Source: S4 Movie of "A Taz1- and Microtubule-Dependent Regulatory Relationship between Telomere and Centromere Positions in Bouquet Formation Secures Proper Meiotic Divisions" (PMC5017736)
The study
In Schizosaccharomyces pombe, the authors ask whether the positions of telomeres and centromeres relative to the spindle pole body (SPB, the yeast centrosome equivalent) are linked during meiosis, using mutants, a microtubule drug and artificial tethering of a telomere protein.

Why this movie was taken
It is part of the live analysis of kinetochore components in a telomere clustering-defective mutant. One haploid bqt1Δ cell, which lacks a protein connecting telomeres to the SPB-associated LINC complex, carries both mating-type genes and is induced to enter meiosis in nitrogen-free medium. Green: GFP-tagged Nuf2, an outer kinetochore (Ndc80 complex) component. Magenta: mCherry-tagged Sfi1, an SPB component; overlap looks white. Single panel. Each frame is a deconvolved maximal projection of nine planes 0.5 µm apart, one every 10 min, at 25°C; 29 frames. No clock or scale bar is visible in the first and last frames. Companion movies show Nuf2 alone and wild-type cells.

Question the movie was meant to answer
In a bqt1Δ cell going through meiosis, where is Nuf2 relative to the SPB, and does its signal change over time?

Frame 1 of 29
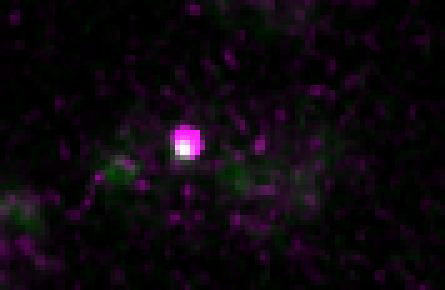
A fission yeast nucleus organises its chromosomes around the spindle pole body (SPB), the microtubule-organising centre at the nuclear envelope, marked here by Sfi1. In vegetative interphase, kinetochores hold the clustered centromeres at the SPB. In wild-type meiotic prophase, the arrangement is known to reverse: Bqt1 and Bqt2 link telomeres to the SPB-associated LINC complex, telomeres gather there and centromeres let go. Cytoplasmic microtubules and dynein then pull the SPB back and forth, dragging the nucleus. Outer kinetochore proteins, including Nuf2, leave the centromeres during this period and return before meiosis I, a remodelling thought to help sister kinetochores attach to the same pole. This cell lacks Bqt1, so its telomeres should not cluster properly; the movie asks whether Nuf2 still leaves the SPB and whether its signal fades and returns.

At the start, the cell has one compact Sfi1 focus, so there are no separated poles and no sign of a spindle. A concentrated Nuf2 signal overlaps one side of it, indicating that the outer kinetochore is assembled and at least some centromeres lie at the SPB, probably still in the vegetative-like arrangement. The faint, diffuse Nuf2-channel patches elsewhere are probably background, not detached kinetochores. One frame cannot show whether prophase has begun.

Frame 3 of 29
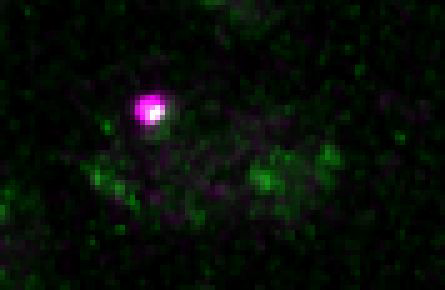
The centromeres are still held at the SPB 20 minutes in, with Nuf2 assembled on them: a compact Nuf2 signal overlaps one edge of the single Sfi1 focus in every frame. The SPB shifts in the same general direction over both intervals, and Nuf2 goes with it, consistent with a physical link between kinetochores and SPB. Nuf2 moves from one side of the SPB to another and ends up trailing it. This probably means that the SPB leads at the nuclear envelope while the centromeres sit on its nucleoplasmic face, although nuclear rotation or drift of the cell could contribute. Horsetail oscillations, known to take minutes, cannot be recognised with 10-minute sampling.

Nuf2's bright overlap is slightly smaller now, but this is too little to call a loss from kinetochores. The stronger scattered Nuf2-channel patches do not show detached centromeres; they are diffuse, and autofluorescence or display scaling could explain them.

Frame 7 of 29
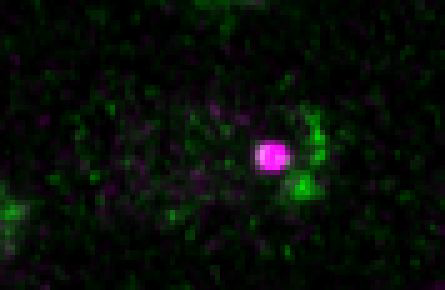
The SPB is now travelling back and forth, as expected if the cell has entered meiotic prophase and microtubules and dynein are pulling the nucleus. It advances, nearly stalls, reverses and then goes well past its earlier positions. The 10-minute sampling cannot resolve single strokes, and cell drift may contribute.

Nuf2 is probably starting to leave the kinetochores. It forms a strong focus on the SPB at frame 4, is weak at frame 5, reappears as a small focus at one edge at frame 6, and is only a pale rim by frame 7. That uneven course is not yet a clear loss, because focus or fast SPB motion could dim or offset the signal. The pale rim hints that some Nuf2 still lies near the SPB, but says nothing about centromeres whose Nuf2 has gone.

The bright patches beside the SPB are probably not released kinetochores: similar patches occupied this region before the SPB arrived. Nuf2's changing side, including the leading side of a net move, weakens my earlier trailing interpretation.

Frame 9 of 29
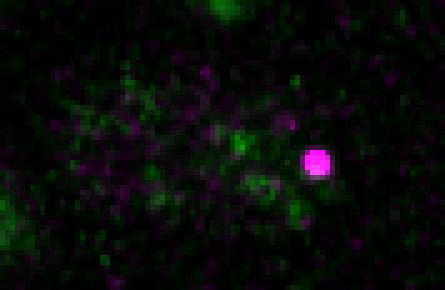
The kinetochores have now probably lost most of their Nuf2, as expected of meiotic prophase, even though this cell lacks the Bqt1 link that gathers telomeres. The pale Nuf2 rim fades by frame 8, and no distinct focus marks the SPB in frame 8 or 9. Sfi1 stays compact and bright, so poor focus is an unlikely reason, and the SPB barely moves between these two frames, so a fast-motion offset is too. Because Nuf2 recovered after its earlier dip, later frames must show whether this loss lasts. Centromeres could still sit at the SPB without Nuf2.

The SPB makes one large shift, then a slight return, which fits continued microtubule pulling. I earlier said the nucleus was being pulled, but only the SPB is visible; without Bqt1, chromosomes may follow poorly. The scattered Nuf2-channel patches change from frame to frame and cannot be identified as centromeres.

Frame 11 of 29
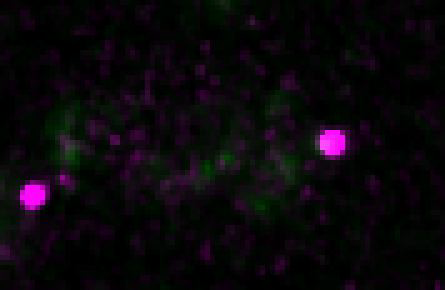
The kinetochores may already be starting to regain Nuf2, right beside the SPB. No Nuf2 focus sits at the original SPB in frame 10, which extends the loss seen at frames 8 and 9. At frame 11 a weak but compact focus appears on one edge of this SPB, brighter than any scattered patch nearby. The scattered patches are dim at the same time, so brighter display does not explain it. The second SPB that comes into view is just as bright in Sfi1 and has no such focus, so leakage from the Sfi1 signal is unlikely. If the focus lasts, Nuf2 was clearly missing for only about 30 minutes, although a faint remnant could be hidden among the patches. This SPB edges only slightly in one direction, though fast strokes could pass unseen between frames.

The second compact Sfi1 focus lies far from the first, entering at the field's edge and then moving inward. It probably belongs to a neighbouring cell, because it is about as bright as the first SPB, which has not visibly split or dimmed, and separated meiosis I poles would be expected to come with strong Nuf2 on the kinetochores. Rapid pole separation between frames is not strictly excluded.

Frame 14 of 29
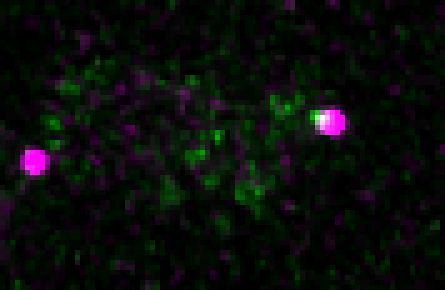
The kinetochores are steadily regaining Nuf2, and the centromeres carrying it lie beside the SPB. The compact focus that appeared at frame 11 stays on the same side of the original SPB in frames 12 and 13, clearly brighter at 13, then becomes strong at frame 14, overlapping Sfi1 and extending just past it. The scattered patches also brighten at frame 14, so display scaling may exaggerate that last step, but the patches were dim while the focus grew at frame 13. Nuf2 was out of sight for only about three frames and came back in the same place, which makes it plausible that these centromeres never left the SPB. Their position during the gap was not seen, so a quick departure and return is not excluded.

The original SPB remains a single focus, so no spindle has visibly formed. The two Sfi1 foci shift in similar directions and keep roughly the same separation, which suggests shared drift and argues against elongating spindle poles. The second therefore still probably belongs to a neighbour; it shows a faint Nuf2 focus at frame 13 but not at frame 14.

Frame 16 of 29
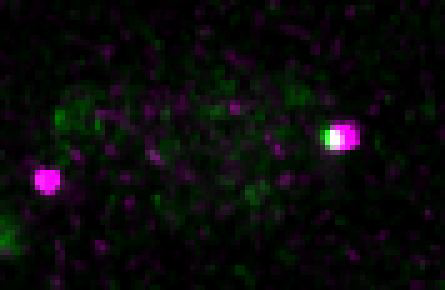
The kinetochores are keeping and building up the Nuf2 they regained. The Nuf2 focus persists on the same side of the original SPB at frame 15 and is stronger at frame 16, while the scattered patches dim, so brighter display alone is unlikely to explain it. Counting from its reappearance at frame 11, Nuf2 was clearly missing for only about 30 minutes, with a weak, uneven signal before and after. The companion wild-type haploid differs: it shows no clear Nuf2 focus for about three hours, and when Nuf2 returns it lies two to three SPB widths away from the SPB. Without Bqt1 the outer kinetochore therefore seems to be lost only briefly, and at least the centromeres forming this focus are at the SPB. Centromeres elsewhere with little Nuf2 would be missed.

The original SPB remains one focus, with no visible pole separation, so the reloaded kinetochores are not yet on a visible spindle. Both SPBs shift together, mostly shared drift, so large SPB movements may have subsided, although fast strokes would be missed. The second SPB still lacks a Nuf2 focus, as expected if it belongs to a neighbour at a different stage.

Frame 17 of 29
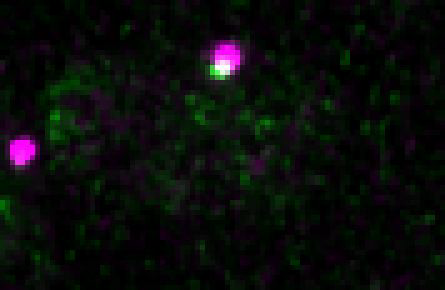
The centromeres carrying reloaded Nuf2 are probably physically attached to the SPB, because they travel with it through a large move. The original SPB shifts by several times its own width in 10 minutes, yet a compact Nuf2 focus of similar brightness still overlaps its edge. Nuf2 swings partway around the SPB but does not trail directly behind the net move, so the attached chromatin probably turned as the SPB moved. The sampling hides the actual path.

The second SPB moves far less, so drift alone cannot explain this shift. That corrects my suggestion that large SPB movements may have subsided: Nuf2 reloading has begun while the SPB is still mobile. Microtubules and dynein may still be driving prophase strokes, or the SPB may be returning towards the cell centre before meiosis I; one step cannot distinguish these.

The original SPB has not visibly split. The gap between the two SPBs shrinks, again unlike elongating spindle poles.

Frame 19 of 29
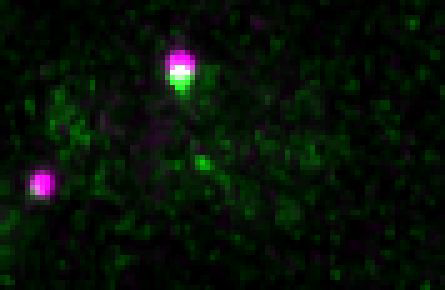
The kinetochores near the SPB are still rebuilding their outer layer, and the centromeres carrying Nuf2 stay with the SPB through another large displacement. Nuf2 looks weaker at frame 18, then forms a stronger focus at frame 19 that overlaps Sfi1 and reaches further beyond it. Nuf2-channel background dims and brightens in step, so display scaling could account for part of this change. The longer focus could mean more loading or centromeres spreading slightly from the SPB.

The original SPB barely moves at first, then shifts by more than its own width while the second moves little, so cell drift alone is not enough. Microtubule pulling probably continues, and Nuf2 sits to the side of the net path. Sfi1 remains a single focus, with no visible pole separation.

A small Nuf2-channel spot far from the SPB could be a detached centromere, but one frame cannot separate it from background. The second SPB has a faint pale edge, perhaps early Nuf2 loading in a neighbour.

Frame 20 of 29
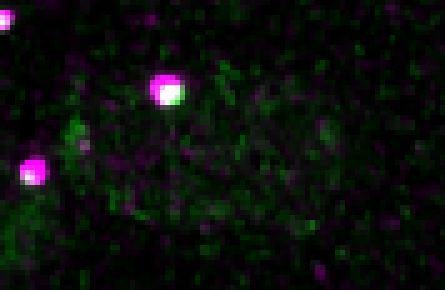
The centromeres carrying reloaded Nuf2 now lie tight against the SPB. The Nuf2 focus that reached beyond Sfi1 at frame 19 has drawn back into a compact, bright overlap on one side, so the earlier extension was not a lasting spread. The attached chromatin may have been briefly stretched, or the pair may simply have turned relative to the viewing axis. Nuf2 stays strong while the scattered signal dims, which supports well-loaded kinetochores.

The SPB moves by nearly its own width while the second SPB shifts a little the opposite way, so some independent movement continues. The original SPB is still a single focus, with no visible spindle.

The isolated Nuf2-channel spot has gone, which weakens the detached-centromere reading. The second SPB's pale edge persists and brightens, making Nuf2 loading in that neighbour more likely. A third Sfi1 focus with pale overlap appears at the field's edge, probably from another cell.

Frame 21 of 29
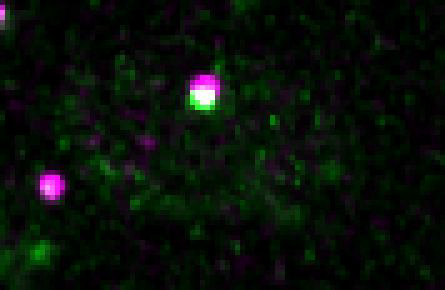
The kinetochores near the SPB now carry strong Nuf2, and their centromeres stay attached while shifting slightly around it. The Nuf2 focus again reaches just past the edge of Sfi1, as at frame 19, after being tight at frame 20. This back-and-forth fits a flexible attachment, or a pair turning relative to the viewing axis, better than progressive release. Background stays low, so Nuf2 is clearly well loaded, but the saturated overlap cannot show whether loading is still rising.

The SPB moves by about its own width. The second SPB shifts partly the same way but less, and the third does not follow, so drift explains only some of this. Nuf2 lies to the side of the net path, not behind it. The original SPB is still one focus, so the cell has fully visible kinetochores but no visible spindle.

The second SPB's Nuf2 is dimmer but still a compact focus, standing out from its surroundings about as well as at frame 20, which supports Nuf2 loading in that neighbour.

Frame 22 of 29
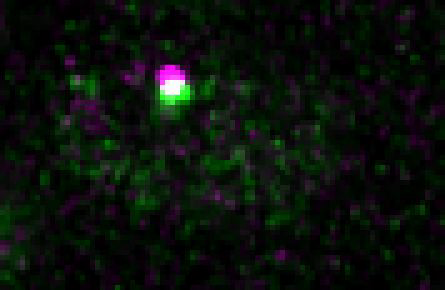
The kinetochores still carry strong Nuf2, and their centromeres stay with the SPB through another move of about its own width. The Nuf2 focus again overlaps one side of Sfi1 and now reaches a little further past it, with a dim skirt beyond. This could mean that the clustered centromeres are loosening slightly from the SPB, perhaps as they prepare to meet spindle microtubules, but the reach has already come and gone, so one frame cannot show release. Nuf2 still lies mostly to the side of the net path, leaning slightly behind it.

The original SPB remains a single focus, so Nuf2 has been back beside it for nearly two hours without a visible spindle. The second and third Sfi1 foci have both disappeared, probably because those neighbours left the field or focal range. This removes the reference for drift, so I cannot say how much of this SPB move was driven by microtubules.

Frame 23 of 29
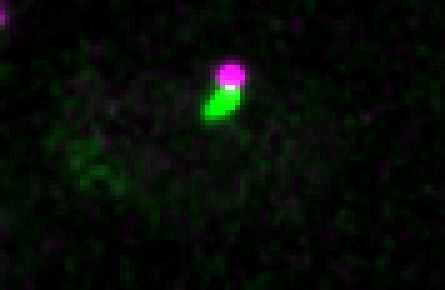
The centromeres are now shifting off the SPB while keeping one end of their cluster against it. Nuf2, which mostly overlapped or hugged Sfi1, now forms a strong, elongated body about one and a half SPB widths long, with only a thin strip of overlap. The background dims in both channels, so brighter display cannot explain this, and Nuf2 loading has probably increased. This is the clearest extension so far and strengthens the loosening suggested at frame 22, though similar but smaller extensions reversed before.

Several centromeres may be strung out from the SPB as its attachment relaxes near meiosis I, or be pushed along early spindle microtubules, which are not labelled. Because the SPB moved about two widths and the far end of Nuf2 leans behind that path, drag could also stretch the cluster. Sfi1 remains a single focus, so no bipolar spindle is visible. Other work reports defective meiotic spindles without the telomere bouquet, but also that about half of bqt1Δ cells divide successfully, which it attributes to chance contact between a centromere and the SPB [PMC5674143]. A one-sided spindle is therefore possible, but this cell has had just such a contact. The Sfi1 signal at the field's edge probably belongs to a neighbour.

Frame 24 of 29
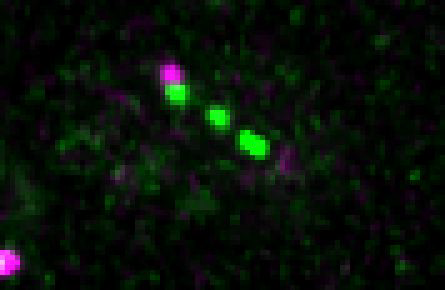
The centromeres have broken out of their cluster and now lie in a row, probably because spindle microtubules have captured them as the cell enters meiosis I. Nuf2's single elongated body has become three: one still touching the SPB, one farther out and a longer one farthest away. All are strong, so the kinetochores are loaded as they spread. A haploid fission yeast has three chromosomes, so each body could be one chromosome's kinetochores, the longest perhaps partly separated sisters, though nothing here identifies them. This near-straight row favours spindle forces over my earlier idea of drag behind a moving SPB.

The bright SPB lies at one end and covers only about half its earlier area, as expected if the duplicated SPB has split. A faint Sfi1 patch just beyond the other end, in line with the row, is brighter than any other scattered Sfi1 signal in this frame, so it is probably a dim or out-of-focus second pole. A one-sided spindle with kinetochores pushed outward remains possible, because the patch is not yet a compact focus. The bright Sfi1 focus at the field's edge lies off this line and probably belongs to a neighbour.

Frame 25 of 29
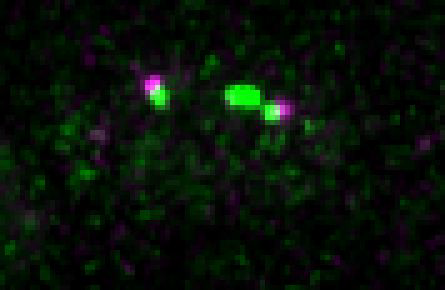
The cell has a bipolar spindle, and its kinetochores are moving along it. A second compact Sfi1 focus now marks the opposite end of the Nuf2 row, so the faint patch there at frame 24 was probably already the second pole, and a one-sided spindle is now unlikely. The pole-to-pole axis has turned, but its projected length has hardly changed, so there is no sign of anaphase elongation.

One Nuf2 focus still overlaps the original SPB, another now overlaps the new pole, and a large body lies beside the second. The middle kinetochores have probably moved toward the new pole and joined others there, leaving a gap near the original SPB. This lopsided arrangement could be early segregation, or chromosomes still shuttling between poles: a haploid cell has no homologous partners to balance pulling forces in meiosis I. Nuf2 remains strong, so kinetochores stay assembled. The neighbour's Sfi1 focus has gone from view.

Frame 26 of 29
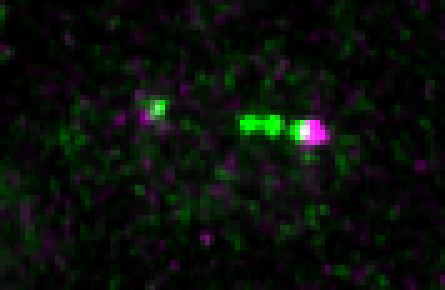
The spindle poles are now farther apart, but the kinetochores between them have not finished moving to either pole. The projected spindle is roughly a quarter longer than at frame 25. This could be early anaphase elongation, or simply a tilted spindle turning flatter to the viewing plane.

Each pole still has Nuf2 beside it, and the large middle body keeps about the same relative position, nearer one pole. It has stretched along the spindle into two joined lobes, as if microtubules are pulling its kinetochores apart. The lobes could be two chromosomes or sister kinetochores under opposing pulls; normally, sisters are held toward the same pole in meiosis I. Strong Nuf2 shows these kinetochores are still assembled.

The pole nearer this body now has the brighter Sfi1, while the other pole and its Nuf2 have dimmed together, probably because that end moved in depth. If the spindle instead turned end for end between frames, the poles would have swapped places, so I can no longer say confidently which is the original SPB.

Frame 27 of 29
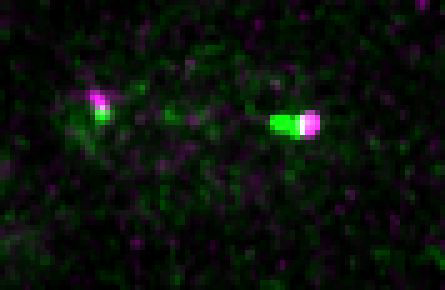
The cell is now probably in anaphase I: the spindle is elongating and the lagging kinetochores have been drawn in toward one pole. The distance between the Sfi1 poles grows by roughly another 30%, and this second increase makes true elongation more likely than a tilted spindle flattening out. The two-lobed middle Nuf2 body has closed its gap with the brighter pole and now forms one short body reaching that SPB, leaving no distinct Nuf2 focus in mid-spindle. This argues against my suggestion that its lobes were sisters being pulled toward opposite poles.

The division looks unequal, with a large Nuf2 mass at one pole and a small focus at the other. A two-to-one split of three chromosomes would fit, since this haploid has no homologous partners to enforce equal segregation, but saturated signal prevents counting and sister separation cannot be excluded. The far pole's Sfi1 has brightened again, consistent with a change in depth. Nuf2 stays on kinetochores during segregation.

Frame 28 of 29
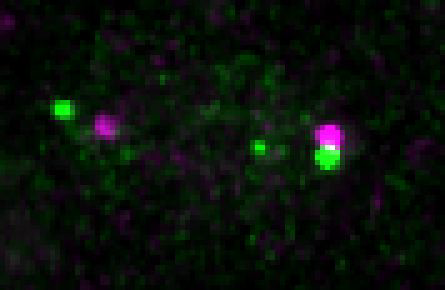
The kinetochores are still moving apart in anaphase I: the centres of the large and small Nuf2 masses are now about 40% farther apart than at frame 27, the widest separation so far. The large mass has drawn into one compact body, so its kinetochores have gathered at one end of the spindle, while a small, bright mass marks the other end. Nuf2 remains strong on both, so kinetochores stay assembled.

The SPBs cannot be used to judge this step, because the Sfi1 image shown here is used at more than one time point in the movie. It does not match the Nuf2 masses: the small one lies well beyond the dimmer pole. This is more likely a mismatch in time between the two channels than a centromere that has come loose from its SPB.

A third, small Nuf2 focus stands out clearly between the two masses, nearer the large one and far brighter than any background spot. It is probably a lagging kinetochore, perhaps a sister chromatid pulled away from its partner, so my view that all lagging kinetochores had reached a pole is less secure. One frame cannot show which chromosome it belongs to or where it is heading.

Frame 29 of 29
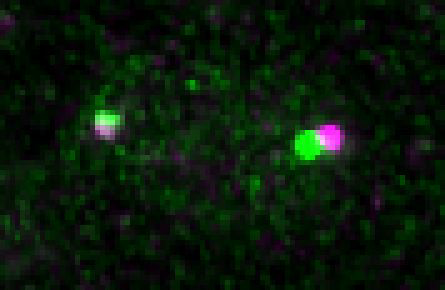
The cell has probably finished anaphase I: its two kinetochore groups have moved back toward each other, as if the elongated spindle has come apart and the nuclei have relaxed inward. The Nuf2 masses are about a quarter closer than at frame 28. The companion wild-type haploid shows a similar inward return after its widest separation. The Sfi1 image is the same one shown at frame 28, so the unchanged pole distance is not evidence. It fits Nuf2 better here, with the small mass overlapping the dimmer SPB and the large mass touching the brighter SPB on its inner side, so it probably belongs to this time. The apparent detachment and swinging of centromeres between the two frames are therefore not established.

The small focus between the masses is gone, and the large body looks bigger, so the lagging kinetochore probably joined it. The unequal split persists, still fitting two chromosomes against one, although saturation prevents counting. Neither SPB has split, so meiosis II has not visibly begun.

Across the movie, Nuf2 starts at the SPB, is clearly missing for only about 30 minutes, reloads beside the SPB and stays on kinetochores through division. Losing Bqt1 did not abolish the apparent loss, but it was brief compared with the wild-type companion, and wherever Nuf2 could be clearly identified before the spindle formed, it was at the SPB.

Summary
Kinetochores hold fission yeast centromeres at the SPB in vegetative cells; in meiotic prophase they normally let go and shed outer components, including Nuf2, then rebuild before meiosis I. In this haploid bqt1Δ cell, Nuf2 lay at the single SPB from 0 to 30 min, then became weak and variable (40–60 min). No distinct Nuf2 focus was seen from 70 to 90 min, while the SPB shifted as expected if microtubules and dynein were pulling it. A weak, compact focus was back beside the SPB at 100 min, brightened by 120 min and was strong from 130 min. It then stayed with the SPB through large moves, sometimes reaching past it. At 220 min Nuf2 stretched outward, at 230 min it split into a row, and by 240 min two clear Sfi1 poles flanked it. The poles moved apart until at least 260 min. The Nuf2 masses were farthest apart at 270 min and about a quarter closer at 280 min, probably after anaphase I. The Sfi1 image is the same at 270 and 280 min, so pole behaviour in that last step is unknown.

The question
Largely answered for visible Nuf2. It sits at the SPB early (frames 1–4), fades unevenly (5–7), has no distinct focus (8–10), returns at the SPB (11–14) and stays through division. Before the spindle forms, its identifiable signal touches or overlaps the SPB; it then spreads along the spindle (24–26) and gathers into two unequal masses (27–29). The companion wild-type haploid differs: it shows no clear Nuf2 focus for about three hours, and Nuf2 returns two to three SPB widths away from the SPB, about 30 min before two poles are seen. Here the gap was about 30 min, and Nuf2 was back at the SPB more than two hours before the spindle. This fits incomplete kinetochore disassembly and centromeres staying at the SPB without Bqt1, in line with reports that the bouquet releases centromeres from the SPB [PMC5674143]. Nuf2 cannot report centromere position while it is absent, and this is one cell of each genotype.

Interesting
1. Nuf2 stayed beside a mobile SPB for about two hours before spreading (frames 11–23). About half of bqt1Δ cells are reported to divide successfully, attributed to centromere–SPB contact [PMC5674143], so this contact may be what let the cell build a bipolar spindle. The association is clear, its role a guess. Imaging an inner-centromere marker with Nuf2 and Sfi1 at shorter intervals, and comparing cells that keep or lose contact, would test it.

2. Nuf2 spread from the SPB before a second pole was clear, and the second pole was first only a dim patch in line with the row (frames 23–25). The poles may mature unequally, or the second may have been out of focus. Low confidence; labelled tubulin with finer z-sampling would distinguish these.

3. Segregation looked unequal (frames 27–29), with a probable lagging kinetochore at frame 28. Two chromosomes against one is plausible without homologues, and the wild-type haploid companion also makes unequal masses, so haploidy may suffice. Saturation and possible sister separation prevent counting. Tagging each centromere in bqt1⁺ and bqt1Δ haploids would separate these effects.

